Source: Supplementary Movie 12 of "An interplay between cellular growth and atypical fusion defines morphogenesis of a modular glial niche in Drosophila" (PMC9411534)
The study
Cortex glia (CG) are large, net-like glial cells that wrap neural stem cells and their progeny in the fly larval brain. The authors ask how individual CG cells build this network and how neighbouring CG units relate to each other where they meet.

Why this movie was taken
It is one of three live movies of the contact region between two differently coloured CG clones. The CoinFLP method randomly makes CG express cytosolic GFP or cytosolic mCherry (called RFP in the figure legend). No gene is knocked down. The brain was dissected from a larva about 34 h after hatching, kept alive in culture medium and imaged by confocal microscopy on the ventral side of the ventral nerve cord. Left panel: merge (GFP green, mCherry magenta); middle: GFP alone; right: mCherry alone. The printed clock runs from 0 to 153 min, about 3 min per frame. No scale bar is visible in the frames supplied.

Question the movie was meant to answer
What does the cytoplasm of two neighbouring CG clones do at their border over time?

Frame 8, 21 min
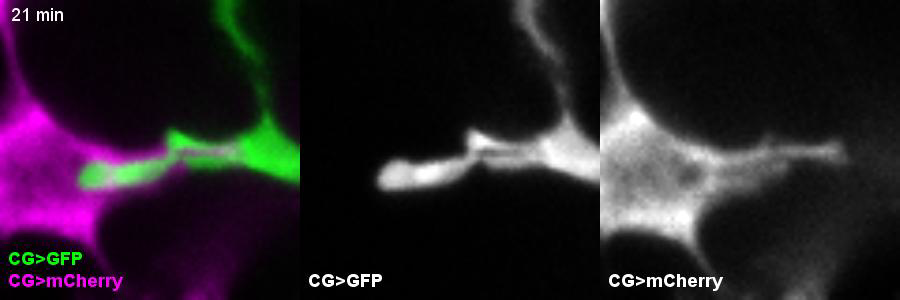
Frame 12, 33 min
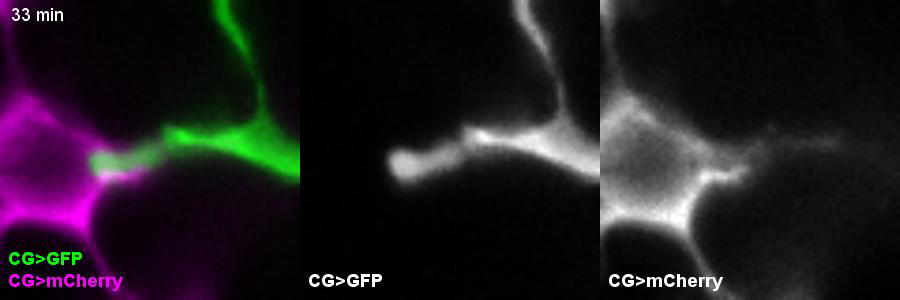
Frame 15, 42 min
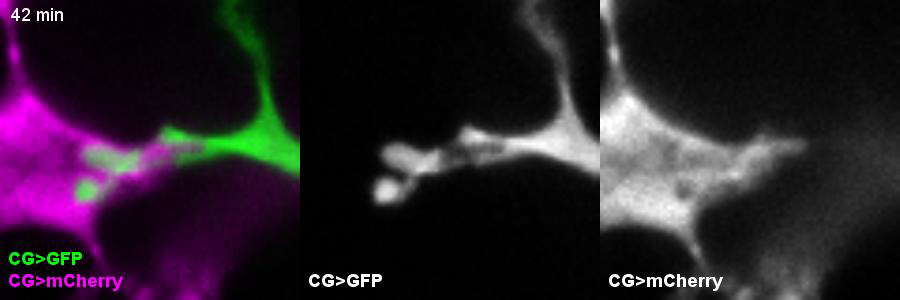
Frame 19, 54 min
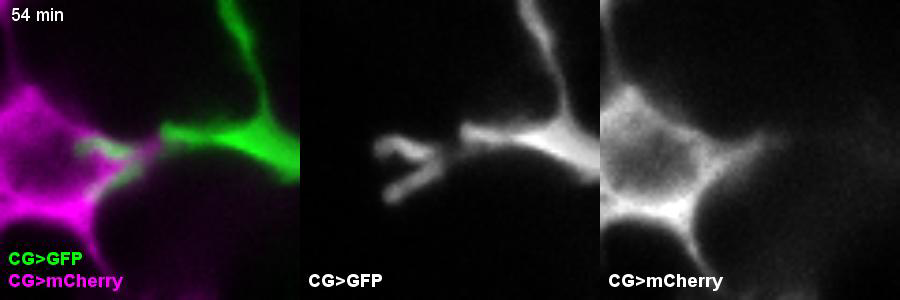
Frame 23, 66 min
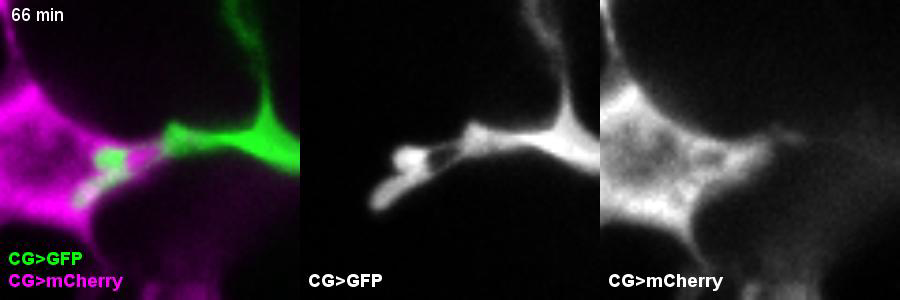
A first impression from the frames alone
Both clones withdraw from each other, so the border may be disengaging as a pair. Seen: at 18-30 min (clearest at 21-24) the mCherry clone reaches far along the GFP arm as a thin strand with a swollen tip, while the GFP clone has a long process in mCherry territory. At 48, 69 and 90 min, with strong deep mCherry haze, the mCherry side is mainly a thick wedge with a much shorter reach. At 138 min, again with strong haze, it ends near the blunt GFP arm and no long strand is clear. The GFP foothold shrinks over the same period. The summary treated the loss as GFP retreat and the mCherry strand as mostly focal. Inference: an initially symmetric interlock is lost on both sides, as in mutual repulsion, a failed attempt at fusion, or a shared loss of adhesion. Slow depth drift beneath the roughly 23 min focal cycle is the main rival.

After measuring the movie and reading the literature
Two glial neighbours withdraw fingers at different times
At one contact between two fly glial cell groups, the red group pulls a thin finger out of its green neighbour within about 15 minutes, and the green group's own fingers shrink roughly 45 minutes or more later, so both lose ground but no joint release is shown.

Tests that would settle this first: full z-stacks of this border and many borders like it. Neither is available. Everything below is one strand at one border.

Two cortex glia clones push fingers into each other. The first reader saw a long mCherry strand early, a short wedge later, and a shrinking GFP foothold, and proposed that the pair was disengaging.

The strand loss is confirmed as far as one displayed plane allows. The strand sits in a slit of the GFP arm (r to -0.68 between the colours), a relation gone by frames 24 and 32. Its contrast is 19-134 in frames 7-13 and 3-9 in all 39 frames from 14 on. Focus does cycle and its deep peaks become shallower, and shallow frames 3-6 also dim the strand. But frames 15-17 are as deep as 8-10 by haze and lack the far strand, and mCherry reach is shorter in 7 of 7 and 6 of 6 haze-matched pairs. A step at 39 min fits better than drift with either of two depth proxies.

GFP also loses ground, but later. Against frames 7-13, mass is lower in only 2 of 7 matched frames at 39-75 min, then in 6 of 6 after 78 min; against frames 14-26 it is lower in 11 of 11. The best step is 84 min by haze and 111 min by nucleus brightness. So loss on both sides is supported; synchronous, paired release is not. I had claimed that GFP advances as mCherry leaves; tight matching does not establish that.

Whether the two losses are linked is undecided. By haze the reaches are uncorrelated. By nucleus brightness, mCherry reach and GFP mass correlate after frame 14 (r = 0.58, autocorrelated data) and mCherry keeps shortening slowly, which goes against independence. The one testable other movie (Movie 13 file) shows no pairing (r = -0.05); Movie 14 cannot test it. I favour separate probing bouts (about 65%) over a delayed link (about 20%). Repulsion, adhesion loss and failed fusion are untested; no marker for them is present.

The paper names this behaviour as probing, and its authors say cortex glia probe a lot. Fig. 7b is this movie and its stills already show the strand long at 18-24 min and shorter at 42 min, uncommented. That panel is labelled Movie 13, ALH48, so the brief's age is probably wrong. Figs. 5 and 6 do not show finger retraction. Contact-driven glial retraction and retracting invasive fingers in myoblasts are known. What is left is the order and timing at one border.

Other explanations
1. Linked loss of the interlock, with a delay (repulsion, loss of adhesion or another shared cause): about 20%. FOR: both sides end below their 21-30 min level; proxy-dependent r = 0.58 after frame 14; positive lags. AGAINST: steps differ by about 45-72 min; Movie 13 file shows no pairing; a mCherry wedge still overlaps the GFP arm at depth at frame 47. No measurement distinguishes repulsion from lost adhesion. 
2. Focal drift alone hides the strand: about 7%. FOR: deep peaks of the focal cycle become shallower (haze 38.4, 37.5, 28, 30, 19, 22); haze and reach correlate (rho 0.64). AGAINST: frames 15-17 are as deep as 8-10; the cycle then sweeps haze 7.6-37 without recovering the strand; the GFP slit fills. 
3. Photodamage or explant ageing: about 5%. Not tested. Saturated mCherry pixels rise late, so global bleaching does not explain it. 
4. Failed fusion: about 3%. No test possible.

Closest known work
PMC9411534 (source, opened) is nearest: same border, probing fingers named and pictured. Left as new: the timed, depth-matched order at this one border (mCherry strand first, GFP later). 
PMC4181976 (opened, passages): zebrafish OPC processes retract within minutes of touching motor exit point glia, with ablation tests. Same: a glial process retracts at another glial cell. Differs: heterotypic, immediate, cause tested. 
PMC4256407 (opened, passages): fly myoblast protrusions extend and retract into the partner within tens of seconds before fusion. Differs: one-sided, much faster, leads to fusion. 
PMC8891220 (opened, passages): review; cortex glia tiling likely involves adhesion; no live border dynamics there. 
PMC10635556 (opened, passages): cortex glia adhesion and chambers; no live clone-border dynamics in the passages read. 
PMC8987577 (search result only, not opened): image analysis of glial tiling.

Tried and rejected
My first draft said GFP 'goes the other way' as mCherry leaves, citing a rise in mass from 197 to 339. That compared haze 15.7 with 19.3; tight pairing gives only +39, up in 5/7, and reach up in 4/7, so the claim is withdrawn. I also dropped 'reach flat after frame 14' and 'uncorrelated' as general statements: both hold for haze but not for nucleus brightness. 
Image-similarity depth matching chose very shallow-unlike partners for many late frames, so it was not used. GFP bleed-through into mCherry is rejected by the anticorrelation inside the arm. Horizontal registration was contaminated by focus (dx up to 47 px) and clipped to 3 px. Searches (18-20, 24-26, 31) matched titles and abstracts only and found no timed reciprocal retraction between cortex glia.

